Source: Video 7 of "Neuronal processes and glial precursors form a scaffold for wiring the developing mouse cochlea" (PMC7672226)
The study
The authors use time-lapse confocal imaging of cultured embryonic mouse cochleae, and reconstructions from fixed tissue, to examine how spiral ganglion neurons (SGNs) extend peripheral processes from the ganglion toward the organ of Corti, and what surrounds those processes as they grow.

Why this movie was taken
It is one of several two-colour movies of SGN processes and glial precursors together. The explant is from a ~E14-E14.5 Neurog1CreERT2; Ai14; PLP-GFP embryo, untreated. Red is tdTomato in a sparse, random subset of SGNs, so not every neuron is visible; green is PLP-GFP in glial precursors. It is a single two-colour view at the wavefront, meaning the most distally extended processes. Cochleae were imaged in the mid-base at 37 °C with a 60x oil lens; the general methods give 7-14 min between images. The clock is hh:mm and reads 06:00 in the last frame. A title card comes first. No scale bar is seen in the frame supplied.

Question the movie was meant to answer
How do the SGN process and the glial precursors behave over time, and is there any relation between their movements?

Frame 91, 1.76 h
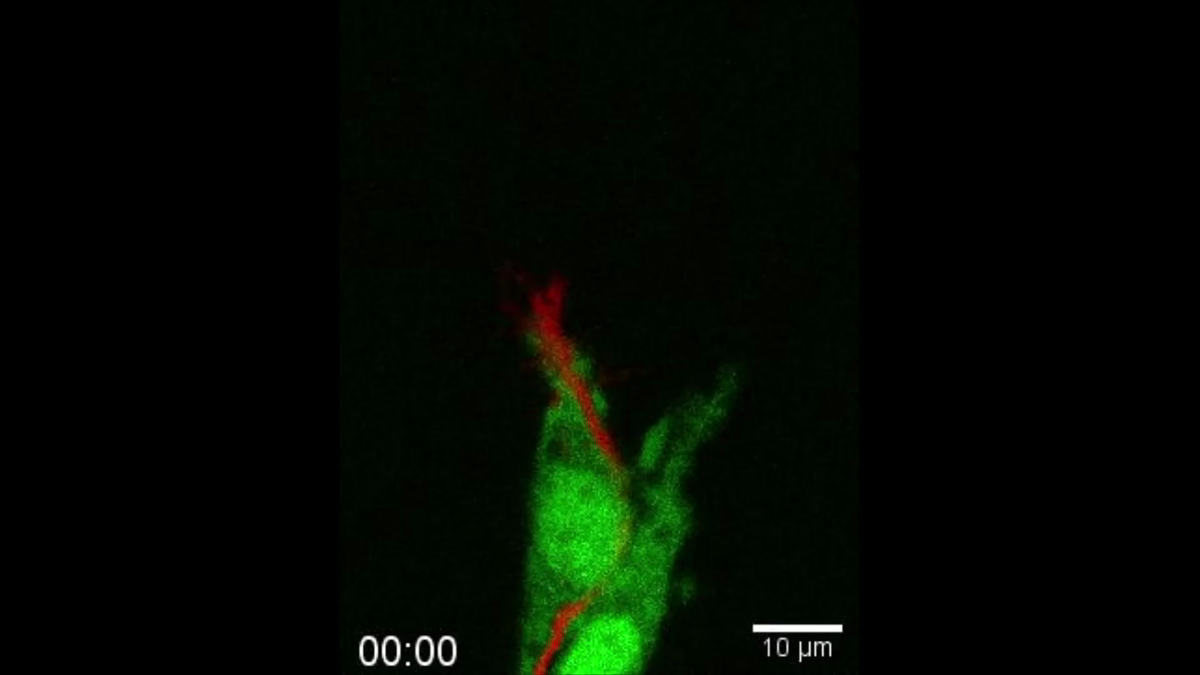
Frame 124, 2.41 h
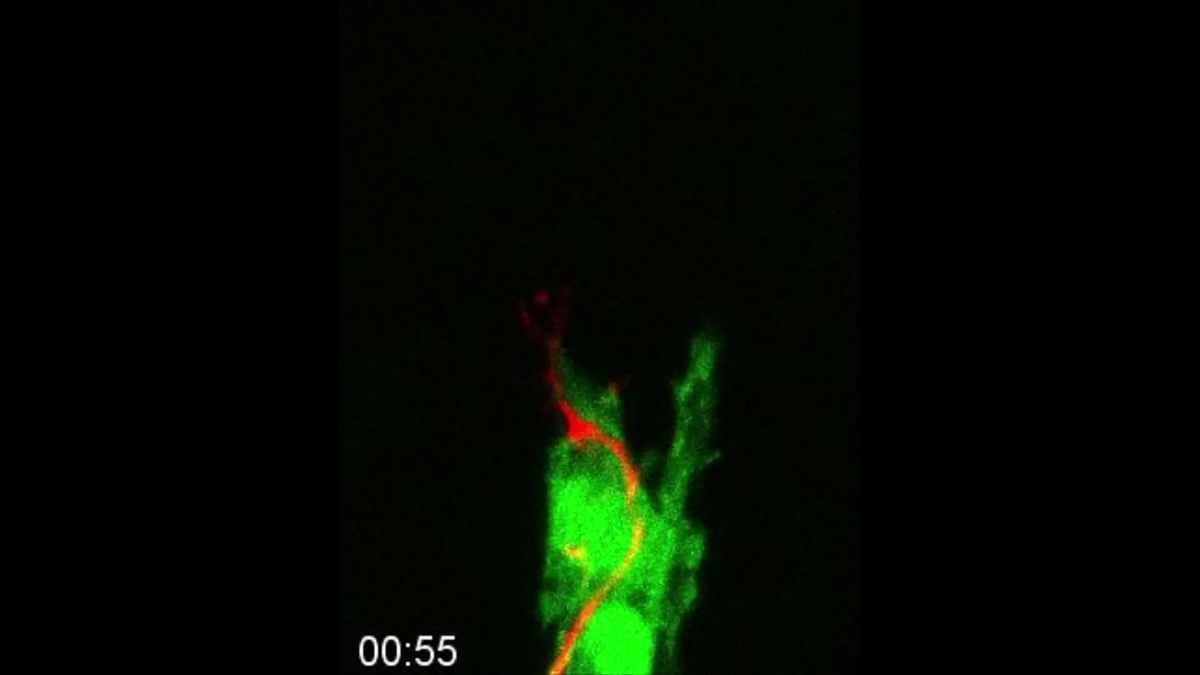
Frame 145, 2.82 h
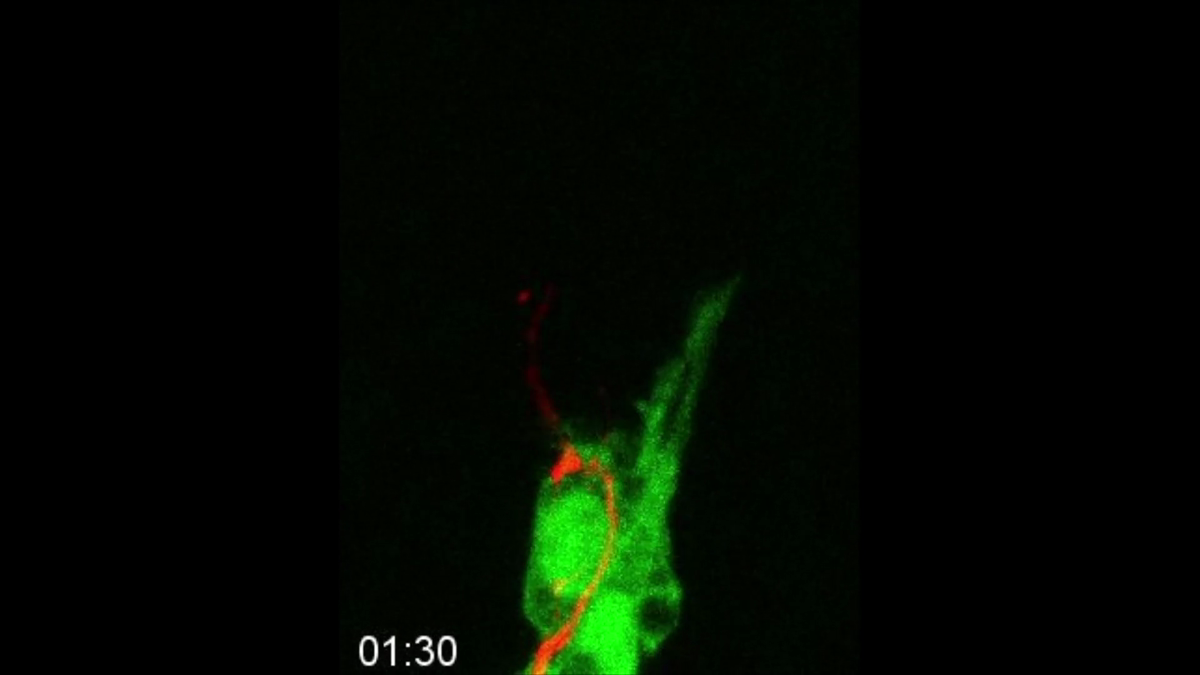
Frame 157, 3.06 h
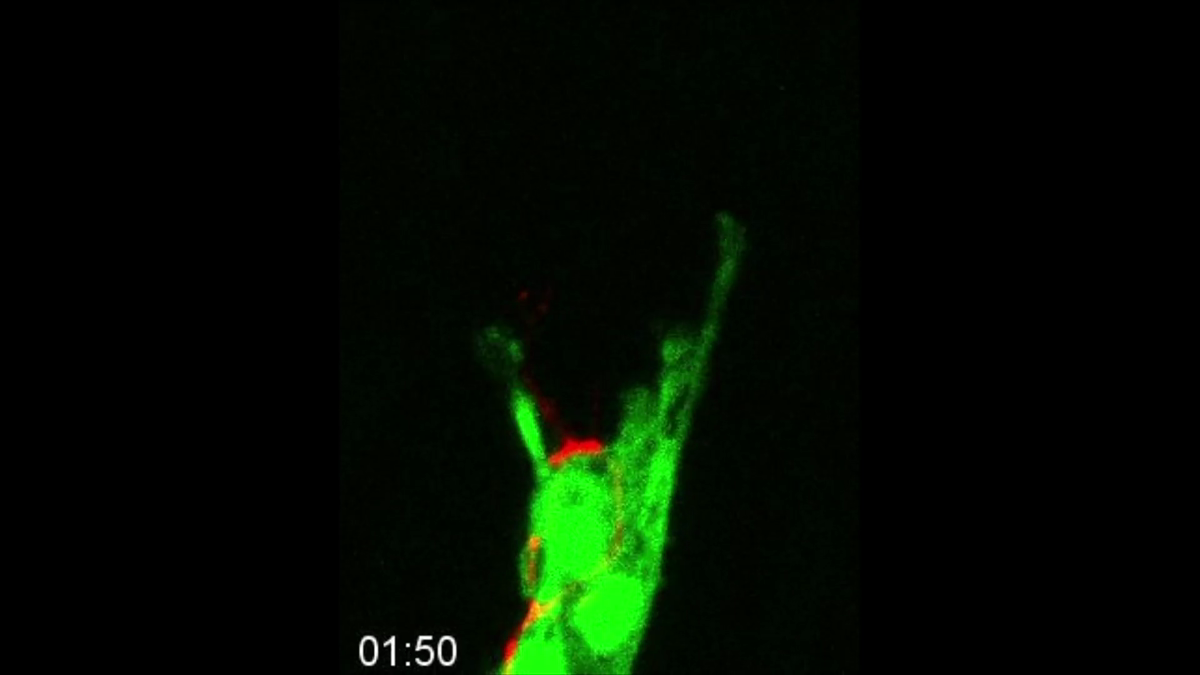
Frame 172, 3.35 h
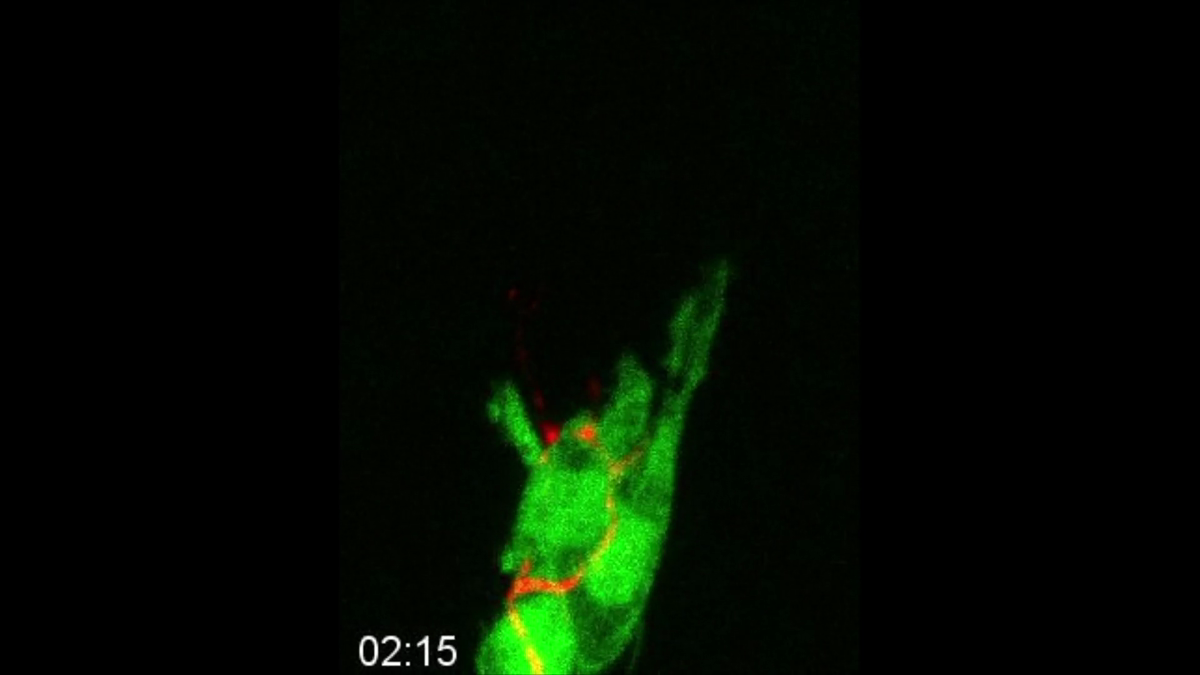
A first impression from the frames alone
The neurite gives up its leading tip after glial cover withdraws and regrows from a side branch on a pre-existing process of another glial cell. Seen: the glial process under the distal neurite pulls back by 00:45. The neurite tip stays in place while its shaft beads and fades. By 02:25-02:30 a side branch farther back overlies the neighbour's process, which was already there, and by 03:40 it carries the broad growth cone. Inference: the process advances by branch substitution, and glial contact may decide which branch keeps its cytoplasm and microtubules. The long lag between losing cover and fading suggests maintenance fails slowly rather than by immediate collapse. Alternatives are defocus of the old tip, an unlabelled axon on the new route, or spontaneous branch turnover.

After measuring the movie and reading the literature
Neurite abandons stalled tip for side branches
In one nerve fibre in one mouse cochlea movie, the tip did not pull back when the supporting cell beneath it withdrew but stayed in place as a fading thread while growth moved to side branches; this was not repeated in four other movies, and whether loss of the supporting cell caused it was not tested.

The cause cannot be tested from this movie: there are no z-stacks, no glial manipulation and no microtubule marker. What follows is one neurite in one movie; none of four other two-colour movies repeats it.

A spiral ganglion neurite begins with its tip partly on a glial process. The published legend says the glia retracts, the neurite retracts, and it re-aligns along a second glial process. The pixels show something different. The glial front withdraws about 14 µm, and overlap with the distal neurite falls from 42% at 00:15 to 1% at 00:20. The tip does not follow: its end spot shifts about 3 µm sideways, with no net backward movement, from 00:30 to 02:55. The shaft dims and a bright node builds over the first glial soma. The spot does not broaden as it dims, whereas the blurred first frame does, so focus loss is unlikely.

Two parts of the first reading need correction. First, there is no long lag. Distal-to-proximal red falls from 0.47 at 00:10 to 0.28 at 00:15, while cover is highest, and to 0.08 at 00:30; only a thread lasts longer. Second, the branch of 02:15 does not seem to carry the 03:40 growth cone. By eye, a second, more proximal branch appears at 03:10-03:15 and takes over, but focus shifts at 03:20-03:45 make this less certain.

Does glial contact decide which branch survives? Evidence is mixed. For: cover and most distal red are lost in the same 20 minutes; the ratio rises from 0.083 to 0.137 when glia return near the neurite at 00:55-01:00; both new branches lie in the glial cluster; a Movie 9 tip withdraws with its glial process; and the paper measures faster, straighter growth on glia. Against: thinning starts no later than withdrawal; the ratio is higher still at 01:10 with glia gone; glia touching the thread in projection at 01:50-01:55 brings no recovery; and three covered processes are lost (branch 1 here, one in Movie 8, one in Movie 9). Movie 10 shows an uncovered neurite retracting end-on.

The best reading is branch competition, perhaps biased by glial substrate. Microtubule or maintenance failure is inference only. The sequence and glial account are in the source paper; the fixed tip and branch takeover are not in the figure and passages read, with Supplementary Information unopened. Contact-stabilised protrusions and glia-coupled retraction are known elsewhere. This is a useful correction to a legend and a new case of a known behaviour.

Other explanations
1. Glial withdrawal causes the tip to be abandoned (first reader; close to the paper). For: same 20-min window, small recovery when glia returned at 00:55-01:00, Movie 9 withdrawal. Against: thinning by 00:15, no recovery at 01:50-01:55, covered branches also lost. About 20%; not testable here.

2. Shared cause acting on glia and neurite together. For: changes overlap within one or two 5-min frames. Not excluded; about 25% as a contributor (overlaps with the best explanation).

3. Old tip only left focus. Against: spot does not broaden as it dims, fixed ghost, swollen node, and the measure detects the blurred first frame. For: frame-to-frame brightness varies (for example 01:35, 01:55). About 10% for the first switch; about 25% for the loss of branch 1, because of focus changes at 03:20-03:45.

4. Plain end-on retraction, as the paper words it. Against: tip in the same place 00:30-02:55, unlike Movie 10, where the tip moves about 160 px, about 30 µm if its 53-px bar is 10 µm. Under 10%.

5. New branches follow an unlabelled axon. Not testable with sparse labelling.

6. The later growth cone belongs to a second labelled neuron. Against: branches join the one visible shaft. About 10% for the second branch.

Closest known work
Nearest opened: PMC7672226 (source; opened in part). Same movie and same glia-first account; it says retraction where the pixels show a fixed, thinning tip and branch takeover.

PMC7076157 (review; opened, selected passages): granule-neuron microspikes stabilised after astrocyte contact, and growth cones that stay attached to olfactory ensheathing cells so that the neurite shortens when the cell moves back. Same: glial contact and protrusion stability, coupled retraction. Differs: here the tip does not follow the withdrawing glia.

PMC3990184 (not opened; abstract opening only): Drosophila branches form by overgrowth then pruning; no glia mentioned there.
PMC4566076 (not opened; abstract opening only): SGN processes retract from outer hair cells.
PMC3981815 (not opened; abstract opening only): Sox10 deletion and inner-ear projections.

Left as new: only the fixed-tip, side-branch route of re-direction in 1 SGN neurite. The literature search was short (4 searches), so wider priority is not claimed.

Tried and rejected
Defocus of the old tip (spot does not broaden while dimming). Global bleaching (whole-field red similar at 00:30 and 02:30). End-on retraction (tip coordinates fixed). A long lag between losing cover and fading (most distal red lost by 00:30). One branch doing everything (two successive branches by eye). Neighbour's cell-body arrival as trigger: nucleus peaks suggest y=543 (02:20) to 454 (02:45), after the branch appeared, but peak identity was too unstable for a firm test. Tip tracking after 03:00 mostly picked up the stump or noise and was not used. The branch 1 against branch 2 intensity comparison after 02:50 was cut off in the output and is not used.

